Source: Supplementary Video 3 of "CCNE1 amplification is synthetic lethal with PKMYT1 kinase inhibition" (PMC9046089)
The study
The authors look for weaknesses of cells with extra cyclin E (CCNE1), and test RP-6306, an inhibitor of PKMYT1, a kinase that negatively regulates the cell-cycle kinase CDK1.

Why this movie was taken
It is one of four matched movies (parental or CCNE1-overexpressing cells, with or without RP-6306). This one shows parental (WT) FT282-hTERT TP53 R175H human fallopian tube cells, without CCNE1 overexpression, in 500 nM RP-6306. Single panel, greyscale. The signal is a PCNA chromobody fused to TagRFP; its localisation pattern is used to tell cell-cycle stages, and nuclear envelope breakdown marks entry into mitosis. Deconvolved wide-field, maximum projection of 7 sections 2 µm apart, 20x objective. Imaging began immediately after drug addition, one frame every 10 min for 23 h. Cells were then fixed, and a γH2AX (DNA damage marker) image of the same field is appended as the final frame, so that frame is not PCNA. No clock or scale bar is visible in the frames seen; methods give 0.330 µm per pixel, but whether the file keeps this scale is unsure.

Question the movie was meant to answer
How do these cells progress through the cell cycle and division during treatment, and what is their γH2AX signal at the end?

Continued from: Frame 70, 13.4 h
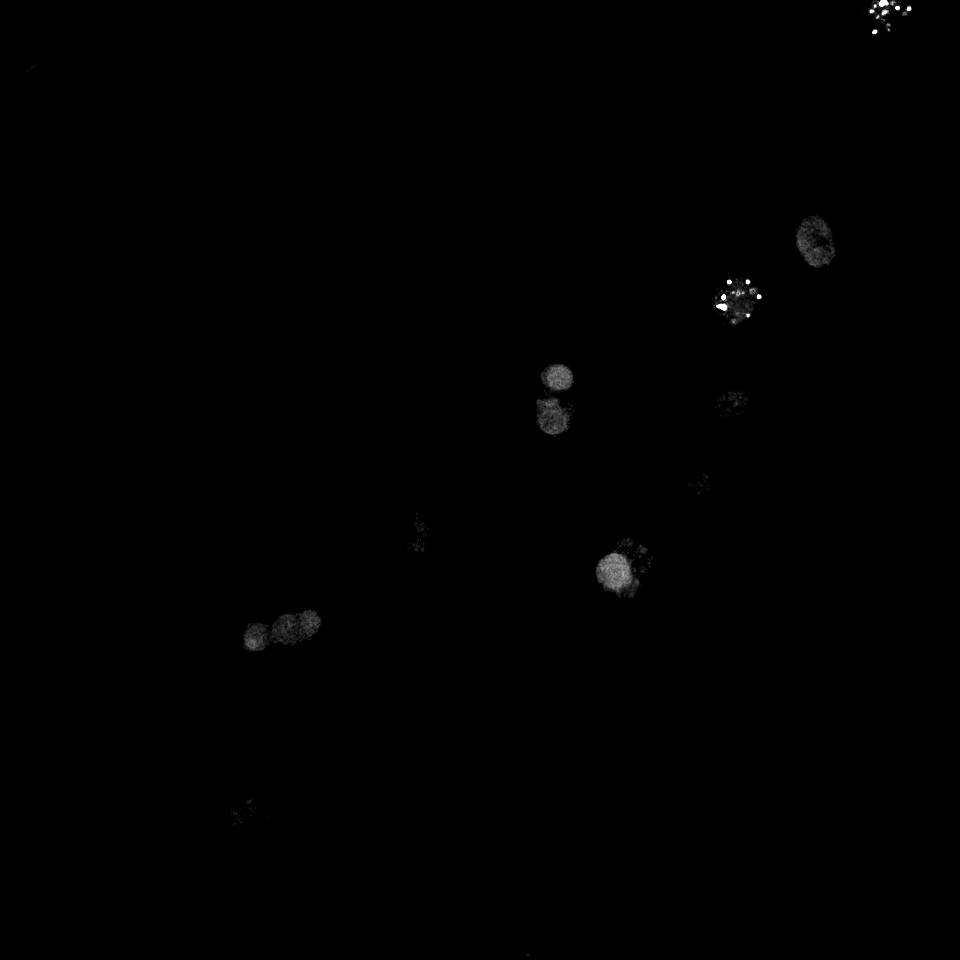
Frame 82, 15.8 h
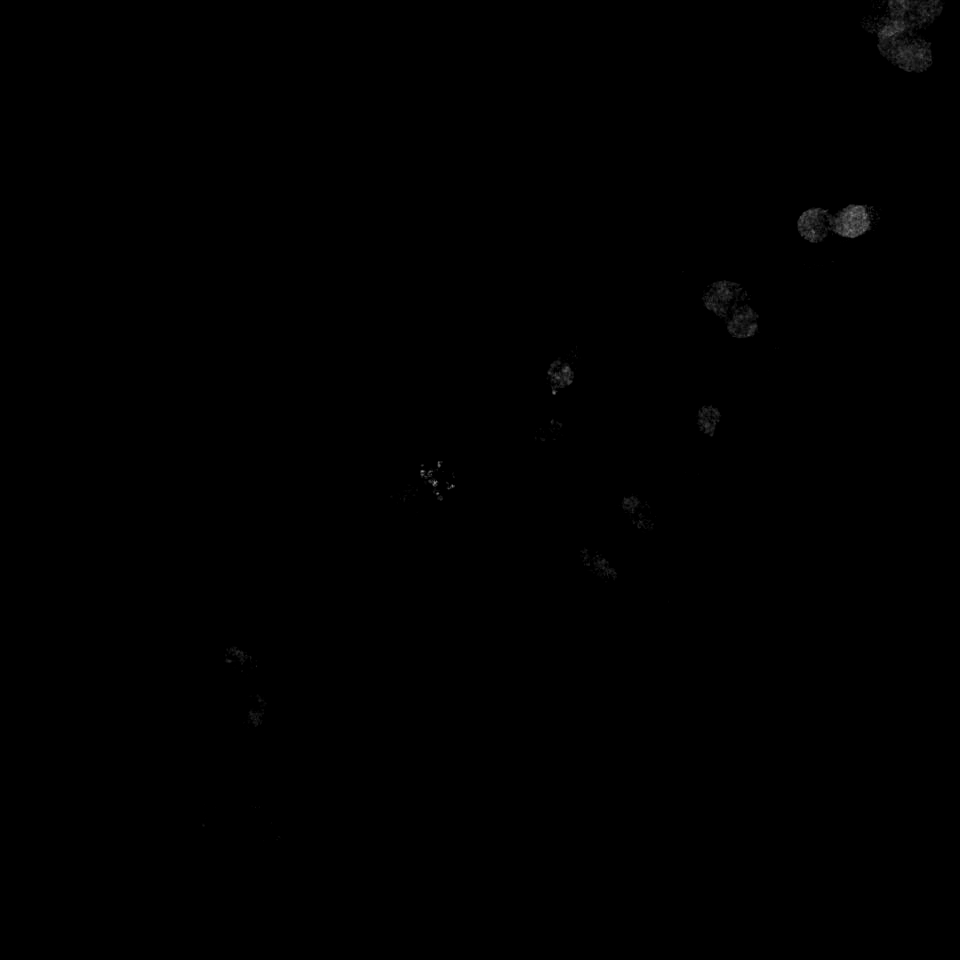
The last of the original replicating cells now finish S phase and divide, repeating the order seen earlier. The neighbouring pair shows this best (times at 10 min per frame): one nucleus, clear of PCNA foci by 11.5 h, stays intact until 12.5 h and rounds up by 12.7 h. Its partner still has bright foci at 11.5 h, is clear by 12.0 h, and fills a round mitotic cell by 12.5 h. Each makes two daughters by 13.5 h, after about half an hour in mitosis. PKMYT1 loss therefore still lets replication finish, though G2 is brief.

At the upper edge, one nucleus loses its last focus at about 12.7 h but stays an intact, smooth interphase nucleus. The cell that divides there is a different one: it enters already rounded at 13.0 h and pinches in two beside and partly over that nucleus.

The leftmost cell's three bodies resolve into two by 12.2 h, so my multipolar reading now looks unlikely. The two-lobed cell also leaves two dim nuclei, so it probably divided in two as well. Many daughters become small and dim, probably as low-PCNA G1 nuclei.

A nucleus left of centre shows discrete puncta in the last frame, about three hours after the nearby division. Early S re-entry is the simplest reading, but a single frame cannot exclude repair foci or a dying daughter.

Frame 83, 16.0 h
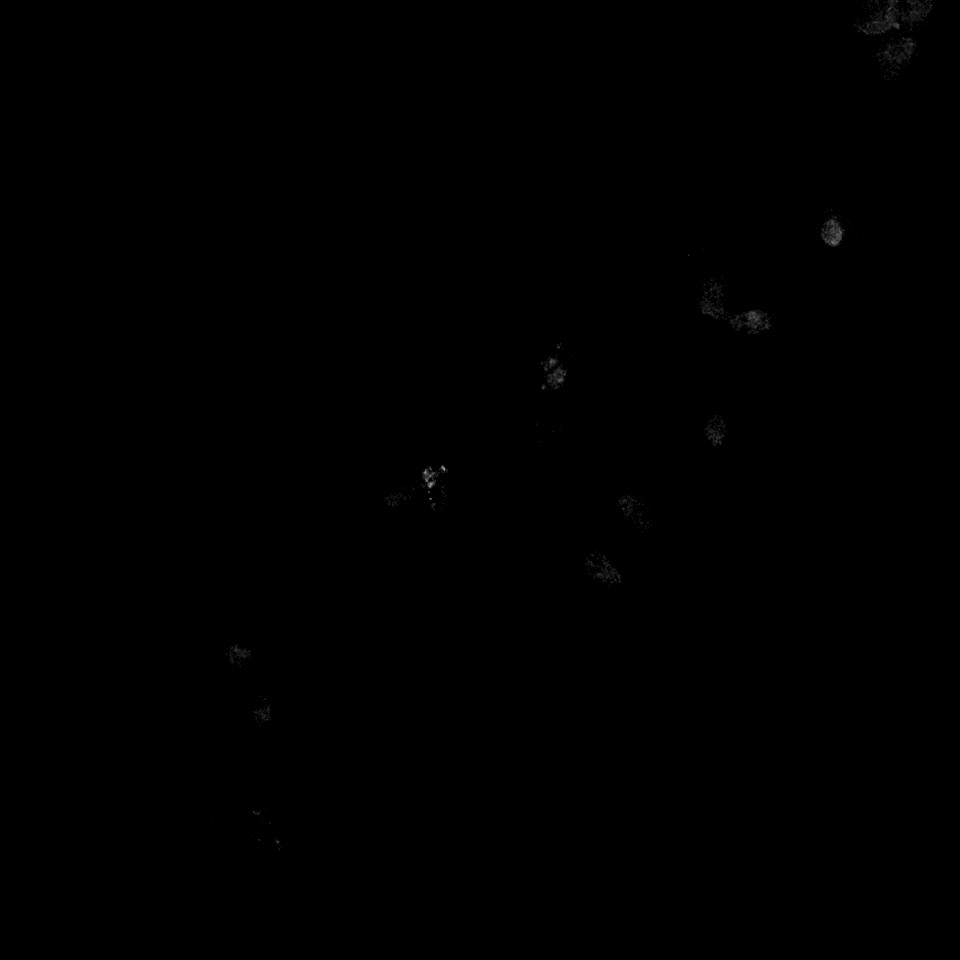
The newest daughters are leaving mitosis and re-spreading, now that CDK1 has presumably been switched off. In the lower of the two recently divided sister pairs, both round cells elongate within 10 minutes and stay joined by a narrow tether, probably the intercellular bridge before abscission. A brighter core in one daughter could be PCNA returning to a re-formed nucleus. The daughters at the upper edge also become dimmer and more irregular. In the upper sister pair, only one compact, bright body remains obvious. The other has probably flattened or fallen out of focus, though overlap or death is possible.

The nucleus with a small satellite, near the centre, looks less healthy: it becomes several lumps and detached dots, suggesting fragmentation, lobing or micronuclei. The punctate nucleus left of centre keeps bright PCNA foci for a second frame, which supports clamps loading at a new S phase; their arrangement changes faster than replication sites should, so movement or folding probably adds to it. The dim patch beside it may be its sister. Faint specks also appear in a daughter of the lowest cell, possibly its first loaded clamps, but one frame cannot show that.

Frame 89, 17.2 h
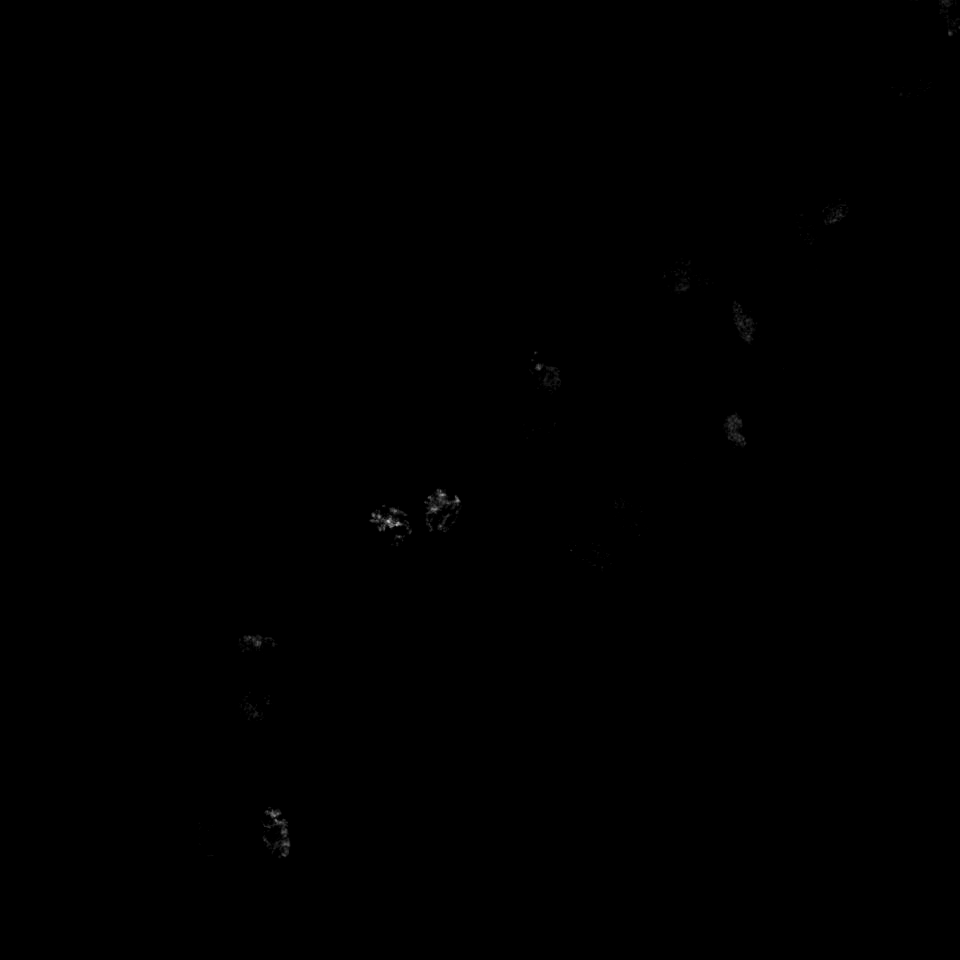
Three daughters are accumulating nuclear PCNA and probably starting a second S phase. Left of centre, the punctate nucleus builds bright, mesh-like PCNA over about half an hour. The dim patch beside it fills out from 14.2 h (at 10 min per frame) into a matching nucleus, so these look like sisters re-entering S phase within about 40 minutes of each other. The lowest nucleus goes from scattered dots to a broad, bright pattern. Both brighten while enlarging, which fits rising PCNA and clamp loading better than compaction or death. Counted from their divisions, G1 lasted only about 3–4 h; mutant p53, with weak p21 induction, may help.

The fragmenting central nucleus regathers into one body with a small attached bud, favouring a misshapen nucleus, perhaps with a micronucleus, over breakup. Other daughters re-spread and dim, as expected in G1, including the missing upper sister, now faint beside its partner. At the upper edge, the smooth nucleus that had cleared its foci compacts brightly at 14.2 h and then fills a larger, even, round profile at 14.3 h, as expected at envelope breakdown, about 1.7 h after its last focus. It leaves the field before dividing.

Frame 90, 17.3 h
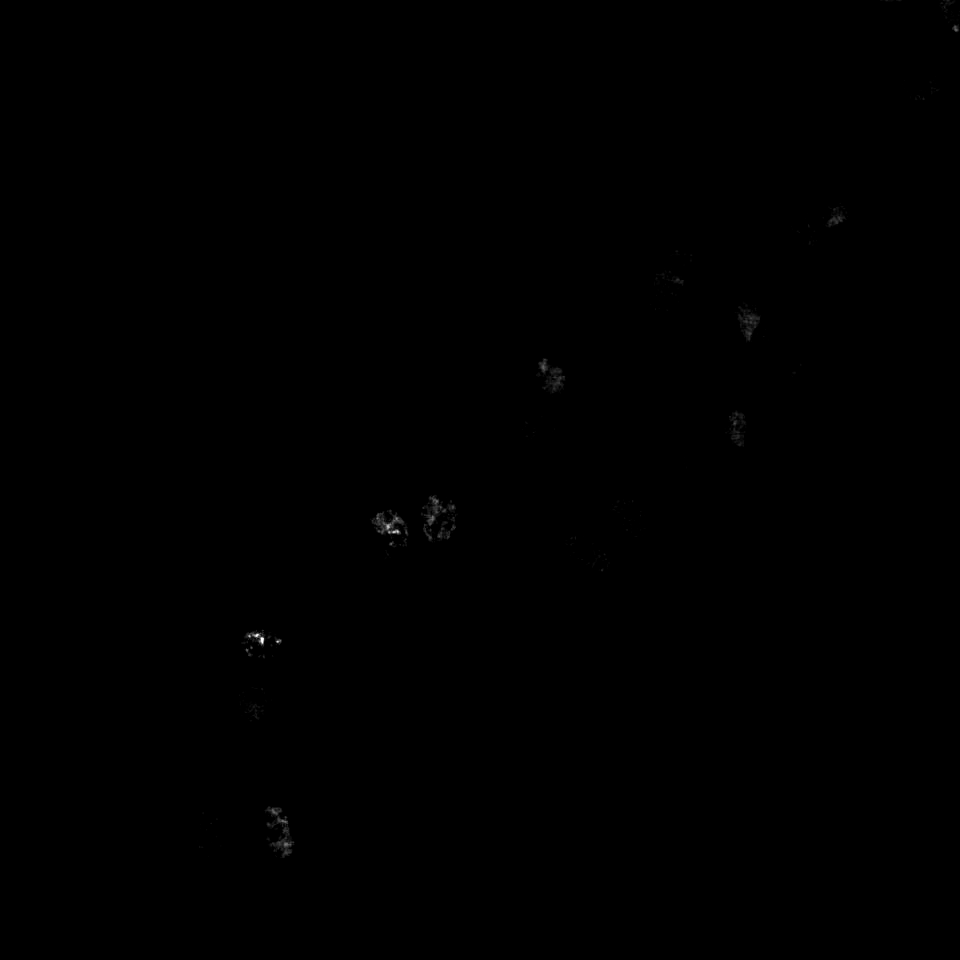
One daughter of the leftmost cell abruptly concentrates its PCNA, possibly as it starts a new S phase. In the previous frame its signal is a dim, granular band; ten minutes later it is several bright, separate clumps with little signal between them. Clamps loading at the first active origins could do this, and the nucleus left of centre also showed discrete puncta before building its mesh-like pattern. Early S phase usually gives many fine foci, however, so a few bright clumps after one frame could equally mean repair sites, a folded nucleus or a change of focus. The daughter below stays dim and diffuse, as in G1, so if they are sisters they are not exactly in step.

The two sisters left of centre keep mesh-like PCNA around dark, probably nucleolar gaps, which supports ongoing replication. The central nucleus keeps its attached bud, again favouring a stable misshapen nucleus over breakup. No nucleus visibly enters mitosis.

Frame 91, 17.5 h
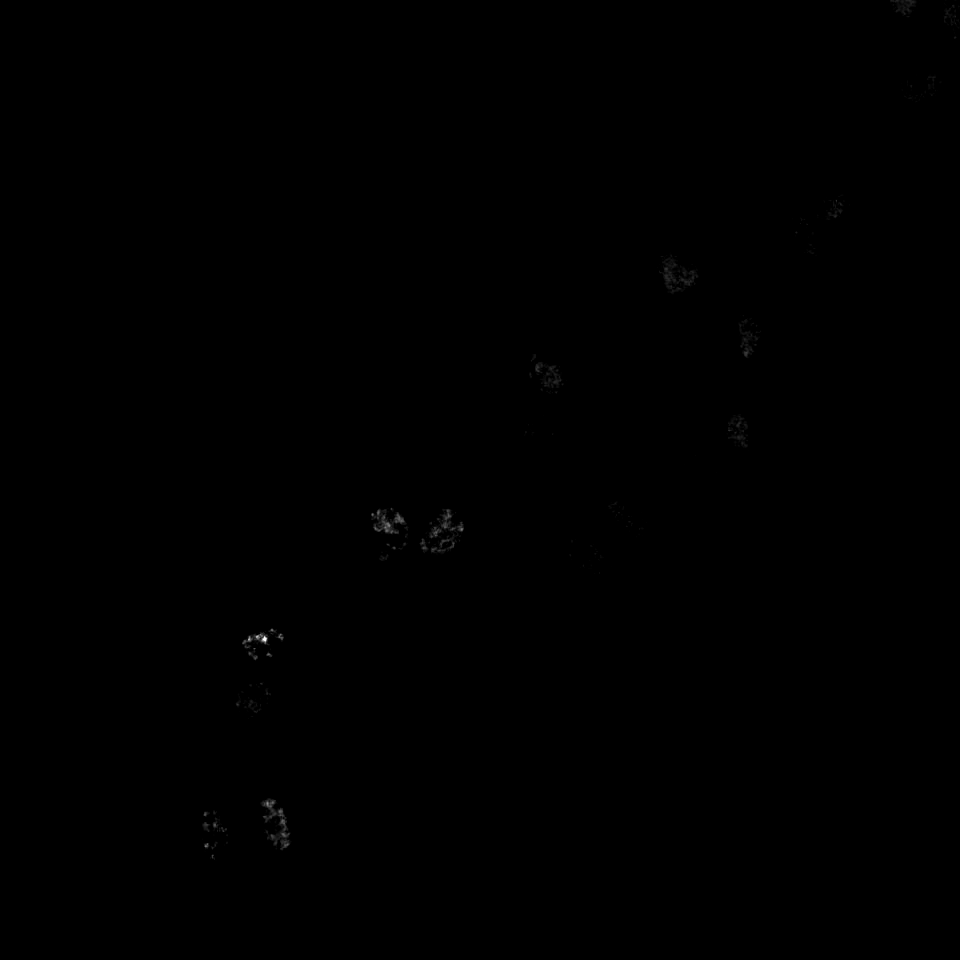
More daughters may be joining the second S phase. Beside the lowest replicating nucleus, a probable sister goes from barely detectable specks to a nucleus with several discrete PCNA foci, as clamps loading at newly fired origins could produce. It trails the lowest nucleus, whose first specks appeared about 80 minutes earlier, so these sisters are less closely in step than the pair left of centre.

The leftmost daughter keeps its PCNA clumps for a second frame, now less intense and spread more evenly, so a one-frame focus artefact is less likely. S-phase entry gains some support, but the coarse pattern remains unusual for early S. Its lower neighbour stays dim.

Above the budded central nucleus, a faint daughter becomes a broad, finely grained, heart-shaped nucleus in ten minutes. New PCNA synthesis alone is too slow for that, so re-spreading or a return to focus probably contributes. The two sisters left of centre keep their mesh-like PCNA, consistent with continuing replication, and no cell visibly enters mitosis.

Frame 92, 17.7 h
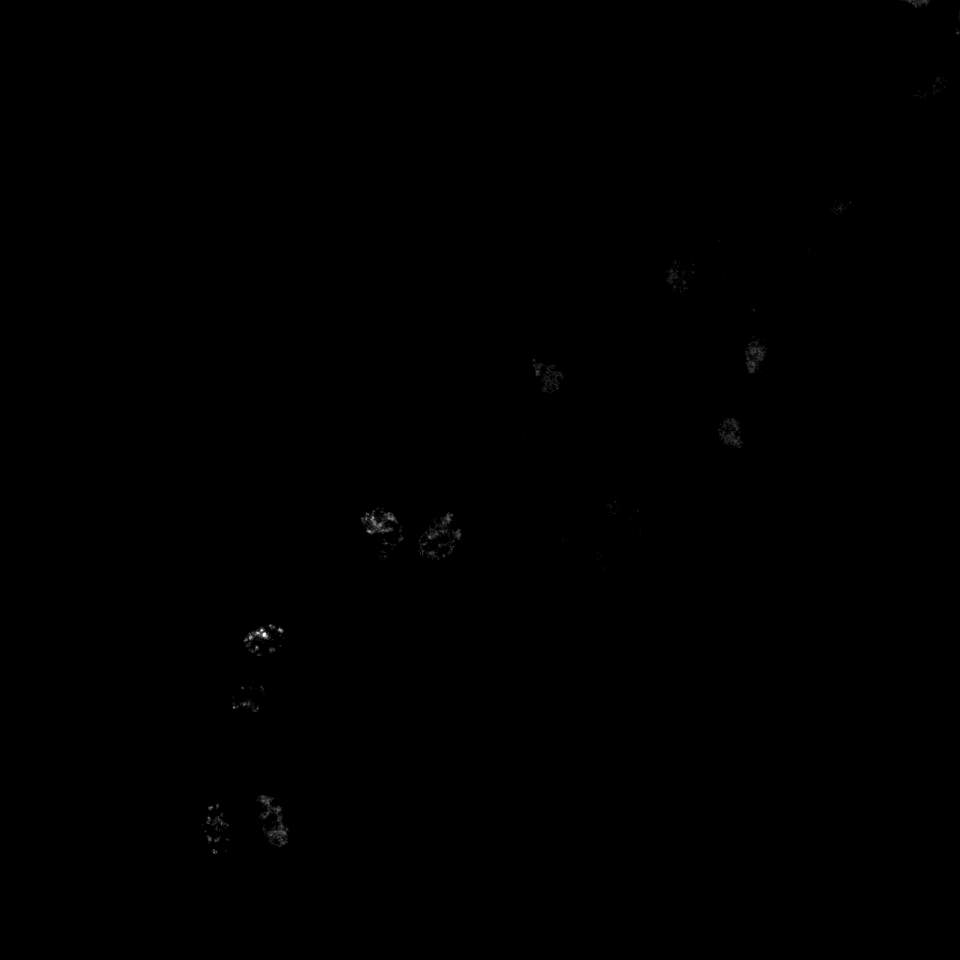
The daughters that recently began loading PCNA appear to be spreading replication through more of their nuclei. The leftmost daughter's clumps resolve into more numerous, separate foci across a full oval nucleus. The trailing daughter at lower left also gains foci, from a few patches to many small ones. Growing numbers of foci are expected as more origins fire and clamps load, and a third consecutive frame makes S-phase entry more likely for the leftmost cell, although its brightest foci remain coarse for early S. Its lower neighbour now shows a few discrete puncta over a dim background, possibly the first loaded clamps, but a single frame cannot exclude a focus change.

The lowest nucleus and the two sisters left of centre keep mesh-like PCNA around dark gaps, so they are probably still replicating. The heart-shaped nucleus is faint and reduced to scattered specks again, so its apparent expansion was probably focus or shape rather than a cell-cycle step. No nucleus visibly enters mitosis.

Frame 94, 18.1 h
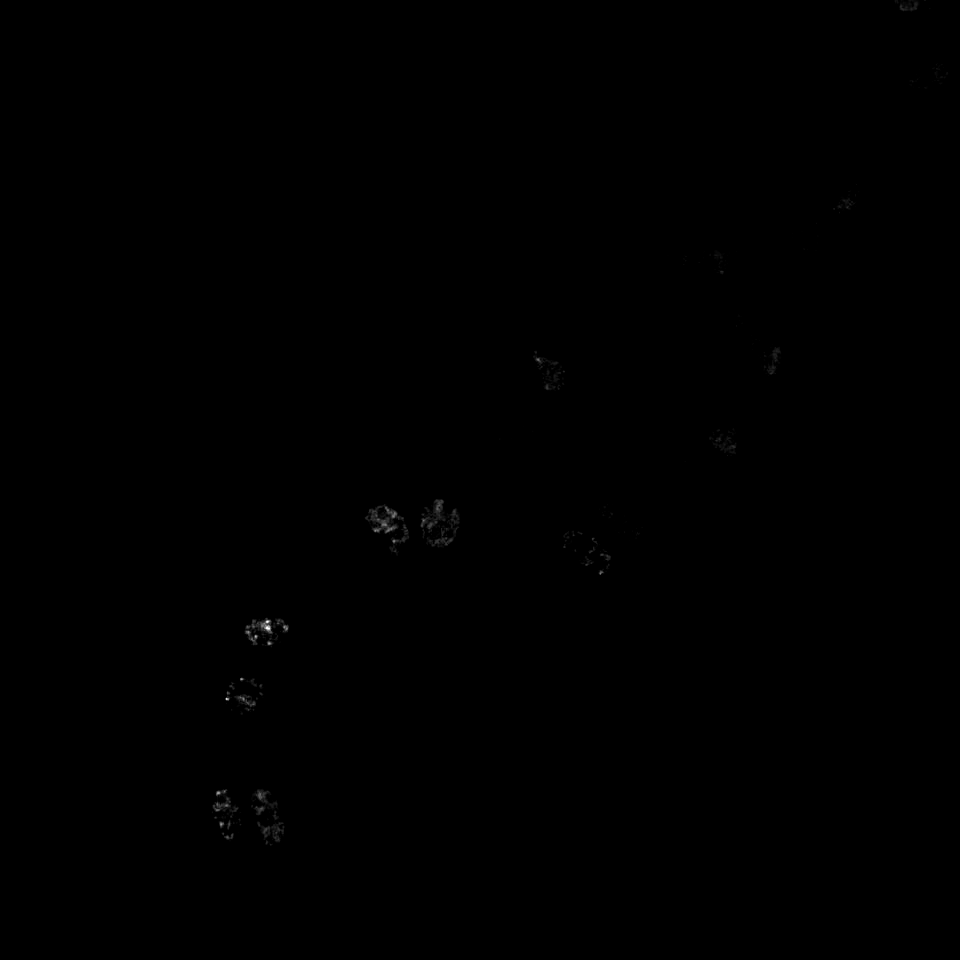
Second-cycle replication continues, and the leftmost daughter's lower neighbour now appears to have joined it. Its few puncta become brighter over ten minutes and, ten minutes later, fill out a round nucleus, with foci along the rim and an internal mesh. That progression fits clamps loading as origins fire better than a focus change. If the two are sisters, they entered S phase only about 20–30 minutes apart, so this pair is nearly in step.

Right of the two mesh-patterned sisters, barely detectable specks give rise in this frame to two small adjoining outlines dotted with PCNA. They lie where one product of the two-lobed cell settled, and may be one lobed nucleus or two touching nuclei starting to load clamps, but a single frame leaves focus possible.

The two mesh-patterned sisters and the lower-left pair still look to be in S phase. Several daughters toward the upper right dim, and one almost disappears; spreading G1 nuclei with little PCNA would explain this, though loss of focus is possible. No nucleus visibly enters mitosis.

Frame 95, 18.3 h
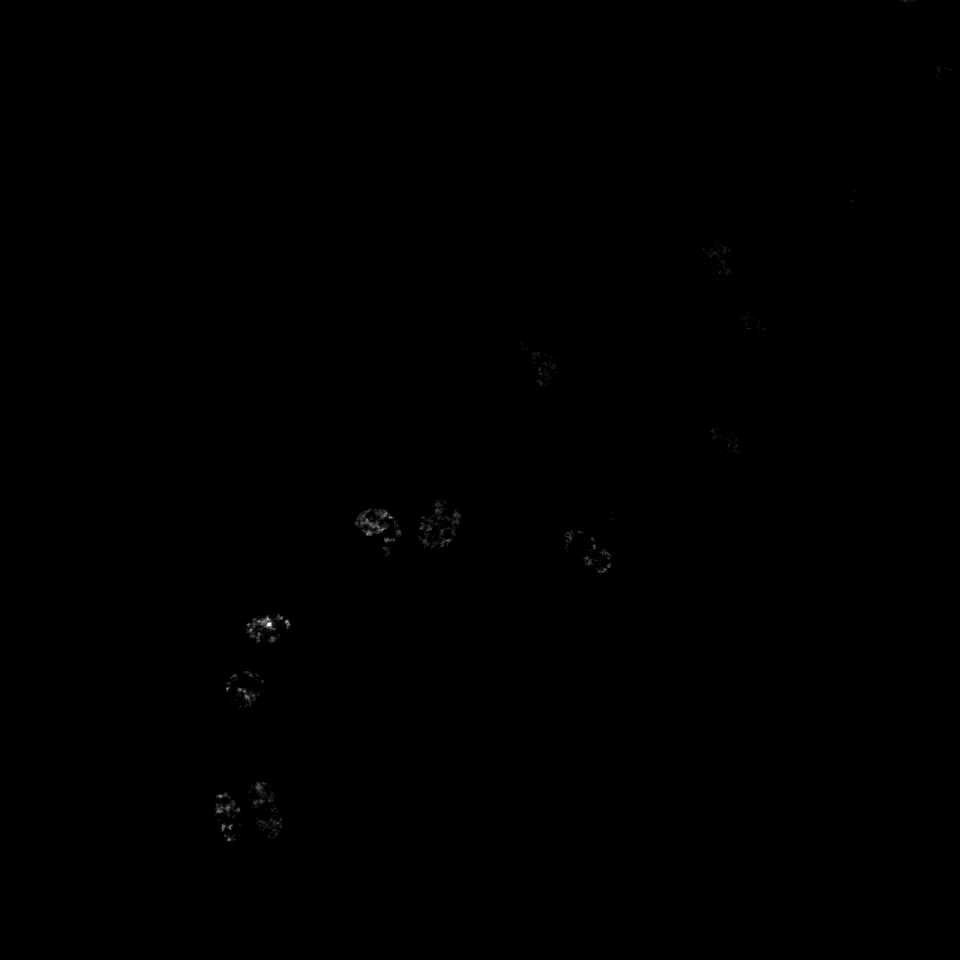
Second-cycle S phase continues, and the newest candidate now looks more like a replicating cell. Right of the two mesh-patterned sisters, the two adjoining outlines persist for a second frame and join into one elongated profile with more PCNA, mainly in its lower half. That fits clamps loading as more origins fire and makes focus alone less likely. It also favours one lobed nucleus over two daughters, although touching nuclei are not excluded. The faint specks beside it could be a sister still in G1.

In the leftmost daughter, foci become finer and fill more of the nucleus, closer to an early S pattern than its first coarse clumps were. Its lower neighbour loses its two brightest rim puncta but keeps many foci, so S phase there still holds. The mesh-patterned sisters and lower-left pair change little, as expected when S phase lasts hours. Upper-right daughters only flicker in brightness, and no nucleus visibly enters mitosis.

